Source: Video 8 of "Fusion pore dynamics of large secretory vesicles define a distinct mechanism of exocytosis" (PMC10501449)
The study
The authors use salivary glands dissected from third-instar Drosophila larvae and kept alive in culture medium. These glands secrete adhesive "glue" proteins from large secretory vesicles several µm across. The authors test which cytoskeletal and membrane-curvature (BAR-domain) proteins act during secretion; one of these is the I-BAR protein Missing-in-Metastasis (MIM).

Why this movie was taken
It is part of the description of where tagged MIM is found in gland cells. MIM fused to the fluorescent protein Emerald is expressed from a UAS transgene with the c135-GAL4 driver and shown in magenta. Glue-DsRed, made from the endogenous sgs3 promoter, marks the content of the large secretory vesicles and is shown in green. The colours are false colours. No drug treatment is stated. Single merged panel: a confocal Z-projection of a cytoplasmic region, one frame every 16 s, 30 frames, printed clock 00:00 to 07:44 (mm:ss, from the start of the video). Scale bar 1 µm.

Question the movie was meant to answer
Where is the MIM-Emerald signal relative to the vesicles, and does its distribution or shape change over time?

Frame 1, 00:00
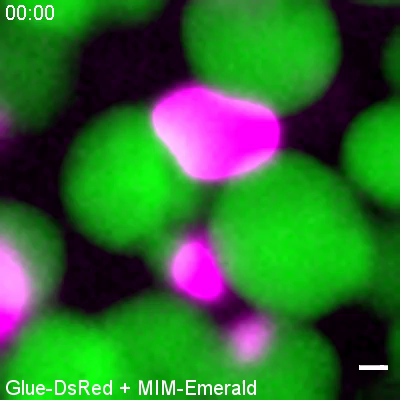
The larval salivary gland cell packs its glue proteins into giant vesicles and stores them until secretion is triggered. From other work, each vesicle then fuses with the apical membrane, opens a pore, acquires an actomyosin coat and is squeezed empty while its membrane crumples and stays separate from the cell surface [PMC10038153]. MIM is a candidate organiser of that membrane: its I-BAR domain binds PI(4,5)P2 and supports membrane curvature, and it also interacts with actin [PMC12839969]. This movie asks where MIM resides in the cytoplasm and whether that pool is static.

At the start the large vesicles are full and roughly round, about 5 µm across, with no lumen or apical surface in view, so this is stored rather than secreting glue. MIM forms no rim around them. Instead it is concentrated in a few bodies, from about 1 to over 4 µm across, while the surrounding cytoplasm is nearly devoid of signal. The largest lies wedged among three vesicles, with smooth edges that follow them and a rounded free end, as expected of a deformable, possibly liquid-like condensate. A solid aggregate of overexpressed protein or a membrane-bound compartment remains possible. Other bodies partly overlie vesicles, most extensively one cut off by the left edge of the field; this overlap may come from the Z-projection rather than from mixing with glue.

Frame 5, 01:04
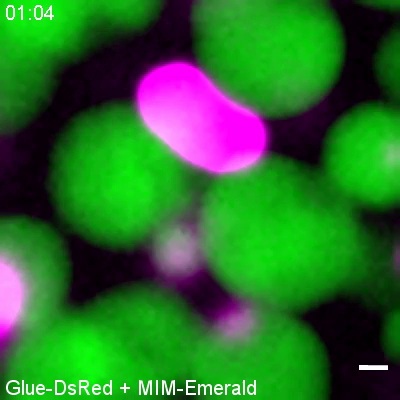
The largest MIM body behaves as a soft, deformable material that yields to the vesicles around it. Within about a minute it changes from a broad wedge into a bean about 5 µm long and under 3 µm wide, mostly by 00:48, as it shifts into the gap between two vesicles. Its concave face moulds to a vesicle that stays round, so the tense, glue-filled vesicle is probably the stiffer partner. A small notch in the opposite face smooths out by 01:04, and both ends stay rounded. This favours a liquid-like body with surface tension over a rigid aggregate, though a flexible membrane-bound compartment could do the same. Slight vesicle shifts and cytoplasmic motion probably supply the force.

The mid-sized body between the vesicles below fades strongly by 00:32, and its smaller neighbour more gradually. The mid-sized body loses its sharp border while its faint outer halo stays about 2.6 µm wide, so it is probably moving out of focus rather than losing MIM; it lies over a small glue vesicle under 2 µm across. Neither body visibly joins the large one. The vesicles stay full without gaining a MIM rim, so this remodelling occurs without visible secretion.

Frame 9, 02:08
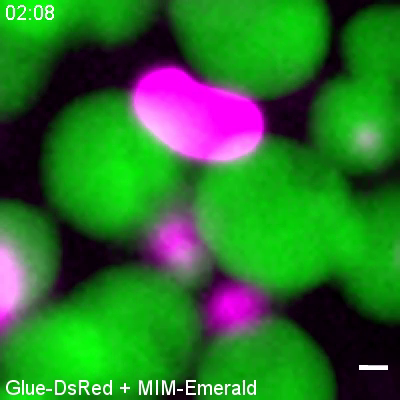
The large MIM body keeps deforming without breaking apart, so its material still flows or bends as a single unit. Its face against the upper vesicle is nearly straight at 01:20, and its lower end broadens. By 01:36 a waist separates two rounded lobes, then this relaxes into a shallower-notched bean while the overall length stays near 5 µm. The notch only partly follows the vesicle's curve, so moulding by that neighbour is not the whole explanation. Cytoplasmic flow or cytoskeletal forces may contribute.

The two smaller bodies below do not follow the same course at first: the upper one brightens briefly at 01:36 and dims again, while the lower one keeps fading until 01:52. Both then brighten sharply within one frame, by 02:08. Such rapid reversals fit movement through the imaged depth better than loss and re-concentration of MIM. In the upper body, MIM had been centred over a small glue vesicle and now lies partly beside it, favouring superposition over mixing. A new MIM spot under 1 µm across moves in from the edge of the field, over a smaller vesicle to the right.

The vesicles drift together, full and without MIM rims, so this dynamic pool still shows no link to secretion.

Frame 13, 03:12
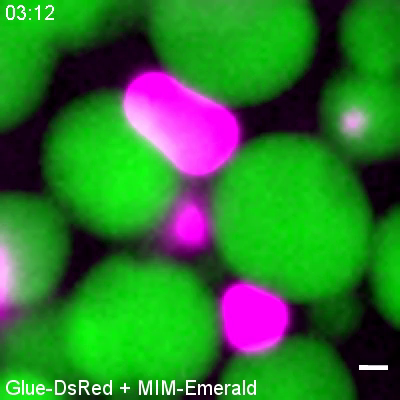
The MIM bodies keep adapting to the spaces between vesicles, and a second one now shows the same softness as the largest. The lower body sharpens abruptly by 02:24 into a round profile under 2 µm across, then broadens to about 2.5 µm and becomes a rounded triangle, its flattened sides facing the three surrounding vesicles. A droplet with surface tension, confined by stiffer vesicles, would behave this way, though a pliable membrane compartment still could too. The apparent growth is probably mostly movement into the imaged depth, since neighbouring vesicle profiles also change; MIM recruitment cannot be excluded.

The largest body turns and straightens as its lower end enters the widening gap between two vesicles, its notch nearly gone. The middle body moves toward it and gains a compact core, with only faint MIM signal between them and no fusion. The glue overlap beside that middle body disappears by 02:40, again favouring superposition over mixing. The vesicles remain full and lack MIM rims.

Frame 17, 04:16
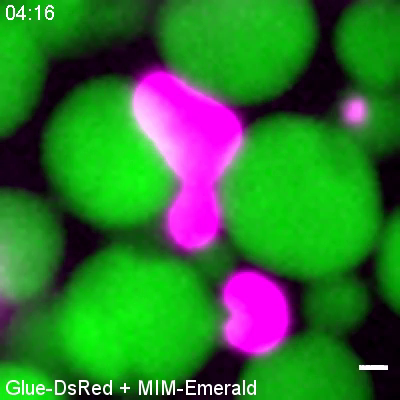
The largest MIM body and the middle one become continuous, as expected if two liquid-like droplets touch and coalesce. The middle body first sharpens and stretches toward its neighbour until, at 03:44 and 04:00, only about half a micron separates their bright edges; the dim signal in this gap is no more than their blurred borders would add up to. By 04:16 a smooth neck a little over 1 µm wide joins them, and the large body's end is drawn out toward it. The neck occupies the narrowest passage between two vesicles, so these probably restrict its width. Fusion of membrane compartments, or an existing link entering the imaged depth, could look the same; a neck that widens and relaxes would favour coalescence.

The lower body acquires a notch by 04:00 that deepens by 04:16. The notch is much narrower than the curve of the adjacent large vesicle, but a small glue-containing profile appears at its mouth and overlaps the MIM edge there. A small vesicle pushing into the soft body is therefore the likeliest cause.

The small MIM spot persists as the glue vesicle behind it fades, suggesting that it lies outside that vesicle. Likewise, the body at the left edge leaves the view while the vesicle it overlay stays full, again pointing to superposition. No vesicle gains a MIM rim.

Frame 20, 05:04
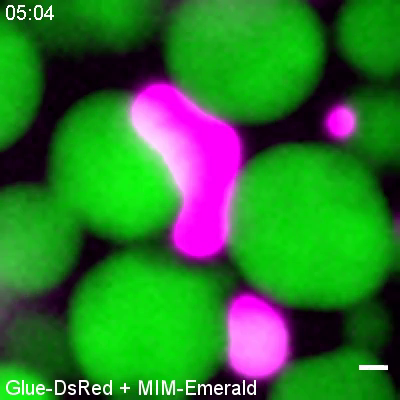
The two joined MIM bodies now merge into one continuous column, which strengthens the case for liquid-like coalescence. The neck widens from about 1 to nearly 2 µm by 04:32, one frame after it first appears. The gap between the flanking vesicles opens by about 0.4 µm in the same frame, roughly half the widening, so relief of confinement and surface tension probably both contribute; material rising into the imaged depth could add to it. The fused body then stays bent and about 6 µm long, with slight narrowing again at the former neck by 05:04, as the flanking vesicles close in once more.

The lower body's notch shrinks by 04:32 and is gone by 04:48. As it closes, the glue profile that lay at its mouth spreads across the body as a round patch about 1.7 µm wide. This is best explained by a small vesicle sliding above or below the MIM body, which rounds up again once it is no longer indented; the projection cannot show which of the two is on top.

The small MIM spot sharpens into a 1 µm disc beside the faint vesicle, supporting its position outside. The vesicles shift but remain full, with no MIM rims.

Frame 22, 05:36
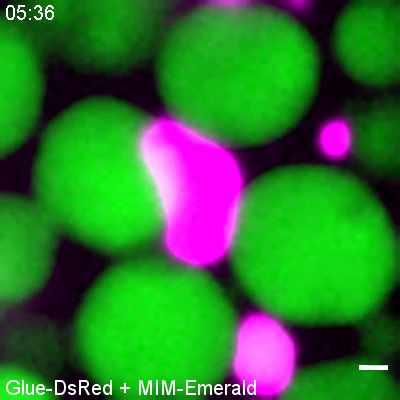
The fused MIM body contracts into a shorter, thicker mass, as a coalesced liquid would when surface tension reduces its exposed surface. It goes from over 6 to about 5.5 µm long while the former neck thickens from under 2 to over 2 µm, so the bend and waist become shallow. Its upper end retracts farther than the neighbouring vesicles drift, and its projected area falls by only about 7%, favouring redistribution over loss of MIM. The flanking vesicles also separate by about half a micron; they may be releasing the body or being pushed apart by it. A membrane compartment could still relax this way.

In the lower body, the glue overlap changes position, and by 05:20 a trace extends past the MIM edge. This favours a separate small glue vesicle at another depth; bleed-through is less likely because the large body has glue-free regions even where its MIM signal reaches the display limit.

MIM signal entering beside the upper vesicle is probably carried in by drift, but is too cut off to judge. The fully visible vesicles remain full and lack MIM rims.

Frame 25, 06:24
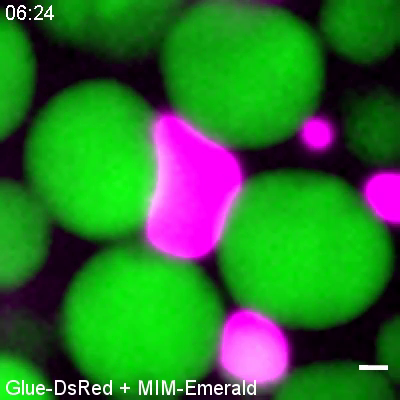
The fused MIM body stops shortening and instead flows to fit its surroundings, as a soft droplet would when stiffer vesicles prevent it from rounding up. Its length stays near 5 µm, but between 05:52 and 06:24 its lower end spreads toward the left-hand vesicle as the vesicles around it shift, and its flanks become concave against neighbours on both sides. It now fills the junction between four vesicles, with no trace of the two original bodies, so the merger has lasted about two minutes. A pliable membrane compartment remains possible.

The lower body becomes shorter and broader, while its glue overlap withdraws from the upper end, again favouring a vesicle at another depth. The small MIM spot moves away from the faint vesicle it touched, confirming that it is not attached to it. Another MIM body enters from 05:52, probably carried in by cytoplasmic motion, and lies against the right-hand vesicle. That vesicle widens slightly and flattens near its MIM neighbours, so vesicles may not be completely rigid. None gains a MIM rim or visibly empties.

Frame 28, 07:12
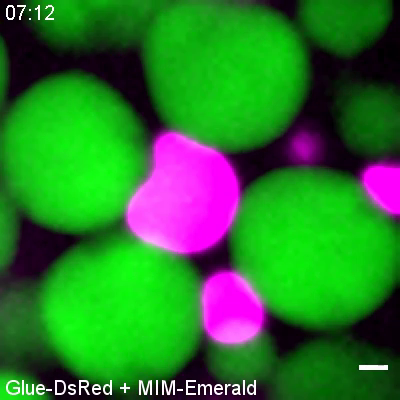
The fused MIM body flows into a shorter, broader mass, combining wetting-like spread into open space with rounding where its neighbours withdraw. By 06:40 it pushes a pointed corner into the cleft between the left and lower vesicles; by 06:56 that tip is blunt, as surface tension would make it. As the right-hand vesicle separates, the flank facing it changes from concave to convex. The body shortens from about 5 to just over 4 µm. The notch facing the left vesicle is deepest when the corner forms at 06:40, about half a micron, and is shallower at 06:56 and 07:12, about 0.3 µm. It remains slightly angular as that vesicle begins to pull away, so the body probably relaxes with some delay after losing contact.

A faint glue haze now spreads across most of the fused body but stops short of its right side. Its edge does not follow the MIM outline, so a vesicle above or below is likelier than glue mixing into the body or bleed-through.

The lower body flattens against the right-hand vesicle and approaches the fused body, but a dark gap of nearly 1 µm remains. Its glue overlap retreats to one end, continuous with a faint vesicle emerging beyond it, which strongly supports superposition rather than enclosed glue.

The small MIM spot fades steadily, probably leaving the imaged depth, though dispersal is possible. The vesicles remain full, without MIM rims.

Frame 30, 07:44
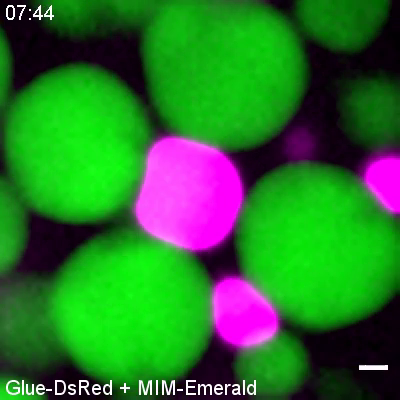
The fused MIM body smooths itself into a compact mass about 4 µm across, as a liquid-like droplet would when surface tension removes an indentation. The notch facing the left vesicle becomes shallower by 07:28 and nearly straight by 07:44. The upper lobe broadens into the indentation while the lower corner draws back, although that vesicle does not withdraw further. The opposite flank stays convex, and the faces against the vesicles remain flattened. The faint glue haze still covers all but its right side, probably from a vesicle at another depth.

In the lower body, MIM narrows into a rounded wedge between its neighbours. Its strongest glue overlap shrinks to a thin strip as a distinct small vesicle emerges beside it, making enclosed glue very unlikely. A dark gap still separates the two MIM bodies, and the small spot has almost faded.

Across the movie, MIM occupies mobile, deformable, merging bodies between full vesicles rather than coating them. After the merger the fused body's projected area falls by about a fifth, so it may be thickening in depth as it rounds, or partly leaving the imaged depth. Shape and fusion favour a condensate, but cannot exclude a membrane compartment or an effect of overexpression.

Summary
The gland cell stores glue in large vesicles about 5 µm across, with a few smaller ones, and holds much of its visible tagged MIM in separate bodies between them. These bodies behave like soft, probably liquid-like droplets confined by stiffer vesicles. From 00:00 to 02:08, the largest body reshapes from a broad wedge to a bean about 5 µm long. At 04:00 a gap of about half a micron still separates it from a smaller body; at 04:16 a neck just over 1 µm wide joins them and widens to nearly 2 µm by 04:32, while the passage between the flanking vesicles also opens. The merged body is a bent column about 6 µm long at 05:04, fills the junction between four vesicles by 06:24, and is a compact mass about 4 µm across at 07:44. Surface tension probably drives this rounding, while drifting vesicles set the flattened faces. Its projected area falls by about a fifth, so some material may thicken in depth or leave the imaged depth. The lower body also remodels but stays separate; a small glue vesicle probably indents it at 04:00–04:16, then slides over or under it. The fully visible vesicles remain full, so none of this accompanies visible secretion.

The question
MIM-Emerald lies mainly in discrete bodies wedged between glue vesicles, not as a rim around them, and these bodies move, deform and merge. The movie answers both parts of the question clearly for this region: 00:00, 02:08 and 07:44 show the position between vesicles, and 04:00–05:04 followed by 06:24 and 07:44 show merging and rounding. Overlap with glue is best explained by Z-projection, most clearly where a separate small vesicle crosses the lower body from 04:16 and emerges beside it by 07:44. What the bodies are is answered only partly: coalescence favours a condensate, but a membrane compartment or an overexpression effect remains possible. Where MIM goes during secretion is not answered here. In the companion recording (Video 9 of the same paper), MIM is a local patch at the fusion site, present before and throughout emptying, so a missing rim alone would not rule out secretion; the unchanged glue content does that better.

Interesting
1. MIM bodies press flat or concave faces against vesicles (06:24) yet round up where neighbours withdraw (07:12). MIM might weakly wet vesicle membranes, perhaps through lipid binding, or simply be squeezed. Confidence is low. Lipid-binding I-BAR mutants, with contact angles measured in unprojected slices, would separate these.

2. The merged body takes about three and a half minutes to become compact, although its neck widens within 16 s. This suggests a viscous fluid slowed by confinement. Confidence is moderate for fluidity, low for viscosity, because material may enter or leave the imaged depth and vesicle movement also opens the neck's passage. Fast 3D imaging, partial-body FRAP and a membrane marker or electron microscopy would test it; endogenously tagged MIM would show whether bodies form at normal levels.

3. Full vesicles lack MIM rims despite abundant MIM nearby. The bodies could be a reserve from which MIM is recruited to fusion sites, or an inert excess. In Video 9, compact bodies persist close to a secreting vesicle while a separate MIM patch marks the fusion site, which fits either. The authors describe the tagged MIM as functional, but that does not show that the bodies are. Confidence is low. Photoconverting one body and following its MIM during triggered secretion, with PI(4,5)P2 and actin markers, would distinguish these.

